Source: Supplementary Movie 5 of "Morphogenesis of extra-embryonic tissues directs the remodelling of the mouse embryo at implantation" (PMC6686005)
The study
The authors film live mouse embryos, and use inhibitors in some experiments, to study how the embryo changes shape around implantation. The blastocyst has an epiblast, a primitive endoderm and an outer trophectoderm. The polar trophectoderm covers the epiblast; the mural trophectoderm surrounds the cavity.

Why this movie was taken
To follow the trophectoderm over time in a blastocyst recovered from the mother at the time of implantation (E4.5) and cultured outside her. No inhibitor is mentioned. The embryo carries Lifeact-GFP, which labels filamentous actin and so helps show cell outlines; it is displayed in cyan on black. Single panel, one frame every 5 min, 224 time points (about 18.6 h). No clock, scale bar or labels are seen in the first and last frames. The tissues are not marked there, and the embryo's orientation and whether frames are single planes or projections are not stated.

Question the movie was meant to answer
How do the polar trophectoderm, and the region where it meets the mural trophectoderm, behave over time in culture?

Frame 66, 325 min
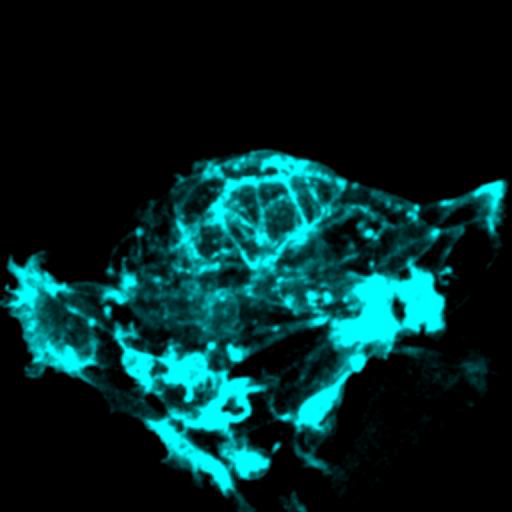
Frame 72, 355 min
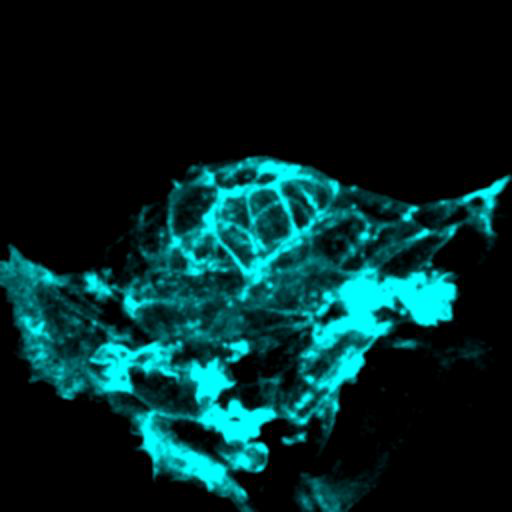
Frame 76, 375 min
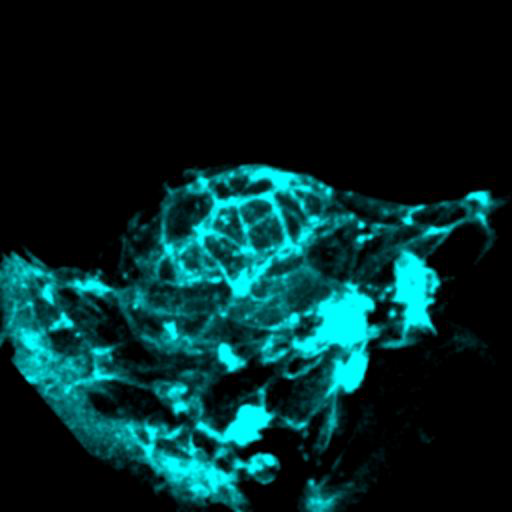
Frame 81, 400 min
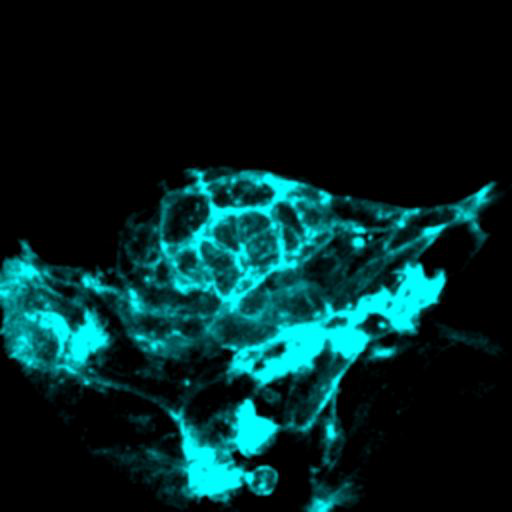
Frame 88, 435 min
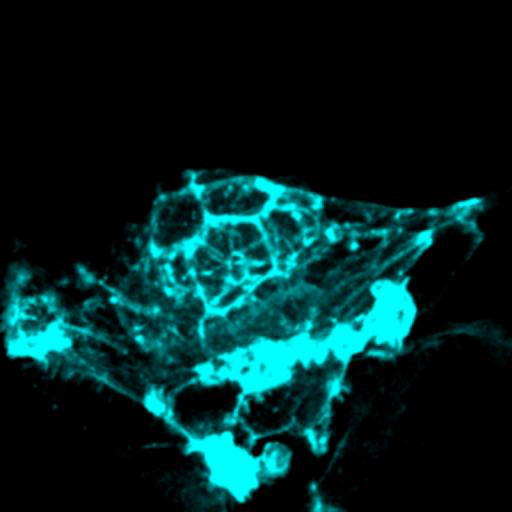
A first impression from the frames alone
The presumed polar layer deepens as the mural arm loses its reach. Seen: between about 300 and 440 min the thin surface layer opens into a row of broad, block-shaped cells. The arm tip draws back into view by 325 min and later outreach brings no lasting gain. Known: in other cultured embryos, attached mural tissue can keep polar cells stretched. Inference: eased mural pull might permit polar cells to gain height without anyone cutting the tissue. The arm still links to the flank by a long concave strand, so release is partial, and the match rests on one embryo.

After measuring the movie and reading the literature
Blocky polar cells probably turn into view
In one cultured mouse blastocyst, blocky surface cells come into view while a spread-out arm of outer tissue shortens; they are more likely surface cells turning towards the camera on a flattening dome than a layer growing thicker because a pull was released, although no depth data exist to prove it.

The deciding test, the height of the polar layer in z-stacks, cannot be run on this movie. It is one projected view of one embryo with one retracting arm. What follows is a judgement between explanations, not a proof.

The finding says that a thin polar layer deepens into blocky cells as an attached mural arm loses its reach, and suggests that eased pull let the cells grow taller.

Two facts are seen. From frame 61 to 88 the strip between the dome's outline and the actin ridge below it widens from about 27 to 43 px. The arm tip, outside the field since about frame 9, reappears at about frames 64-68 and draws back some 40 px. The claim that later outreach gains nothing fails: the arm is back at the image edge in every sample from frame 175 on.

The strip is probably not a layer's thickness. It is bounded below by a junction of the surface mosaic. Followed as it drifts, its central cell opens from about 13 to 34 px tall at nearly constant width, and its upper border comes to lie inside the outline. Meanwhile the dome sinks from 58 to 42 px above its notch, although the same measure finds a clear rise later. A roll of roughly 10 degrees on a flattening dome would do this. Some results do not favour a roll: the flow field would also fit a strip that enlarges in place, the crescent beyond the strip does not widen, and the dome is not a rigid sphere.

The link to the arm is weak. The raw correlation is -0.85 and the strip does widen faster once the tip is in view, but with trends removed r is +0.22, and after frame 89 the strip stops while the arm keeps shortening. The authors' expansion arrows fall on panels that match frames 181 and 217, with the arm out again. In the frames viewed, none of 4 other movies shows a withdrawing arm, and Movie 6 thickens without one.

The paper uses this movie for polar expansion after boundary formation; passages read do not discuss the arm. The idea itself is in print: release by laser or surgery makes polar cells constrict (PMC8826647), and adhesion is inferred to release tension in intact embryos (PMC10476174).

I put change of view with flattening at 65%, in-plane enlargement 12%, ordinary maturation 12% and arm release 7%. Cause is untested throughout.

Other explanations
(1) In-plane enlargement of the strip cells (surface cells spreading as the dome flattens), about 12%. FOR: fits the flow and the thin crescent. AGAINST: cell width does not grow. It would be the opposite of apical narrowing.
(2) Ordinary polar maturation after boundary formation, independent of the arm, about 12%. FOR: the paper reports squamous to cuboidal to columnar change; Movie 6 thickens without a long arm. AGAINST: dome lowers, and the strip cells are broad.
(3) The reader's release model, about 7%. FOR: raw r = -0.85 between strip width and arm tip over frames 64-105; strip widening is faster once the tip is in view (7.05 versus 2.9 px/h); the mechanism exists in other embryos. AGAINST: two one-way trends correlate anyway and the detrended r is +0.22; the strip stops widening after frame 89 (0.94 px/h) while the arm shortens at about the same rate (-9.4 versus -10.8 px/h); the late rise in dome height, which the authors mark as expansion, comes with the arm back at the image edge. One embryo, one event.
(4) Focus, bleaching, display or pure drift, about 4%. AGAINST: mean brightness only 70 to about 60, borders stay sharp, and drift alone cannot change a ridge-to-edge distance.

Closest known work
Nearest, opened: PMC8826647 (Ichikawa 2022, passages). Same idea, tested: cultured E4.5 polar cells stay stretched; infrared laser ablation at the polar/mural boundary makes them narrow apically and elongate within 20 min (n = 6); cutting away the mural tissue gives rapid constriction and invagination after 2 h. Differs: imposed release. Opened: PMC10476174 (EMBO J 2023, passages): in intact embryos, adhesion to a uterus-like matrix is inferred to lower tension, and polar cells constrict in the predicted interval. So release without cutting is also in print; differs in that more adhesion, not loss of an arm, gives it. Abstracts only: PMC7816124 (polar trophectoderm shapes the epiblast) and PMC10157138 (polarity inversion of the polar tissue). Left as new: only a chance, single-embryo pairing on a flat dish, whose polar half is not shown to be thickening.

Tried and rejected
Kymographs and contour overlays; ridge tracking and optical flow, with a synthetic-shift control; detrended correlation and piecewise slopes; circle fits, roll prediction and dome height; co-moving strip-cell borders. Flow was dropped as a decisive test because it cannot tell a roll from in-plane enlargement. Lag could not be tested: arm tip outside the field before about frame 64. Not possible here: z-stacks, inner-boundary height, severing the arm. Searches found no paper on spontaneous mural withdrawal followed by polar thickening; the search covers titles and abstracts only.

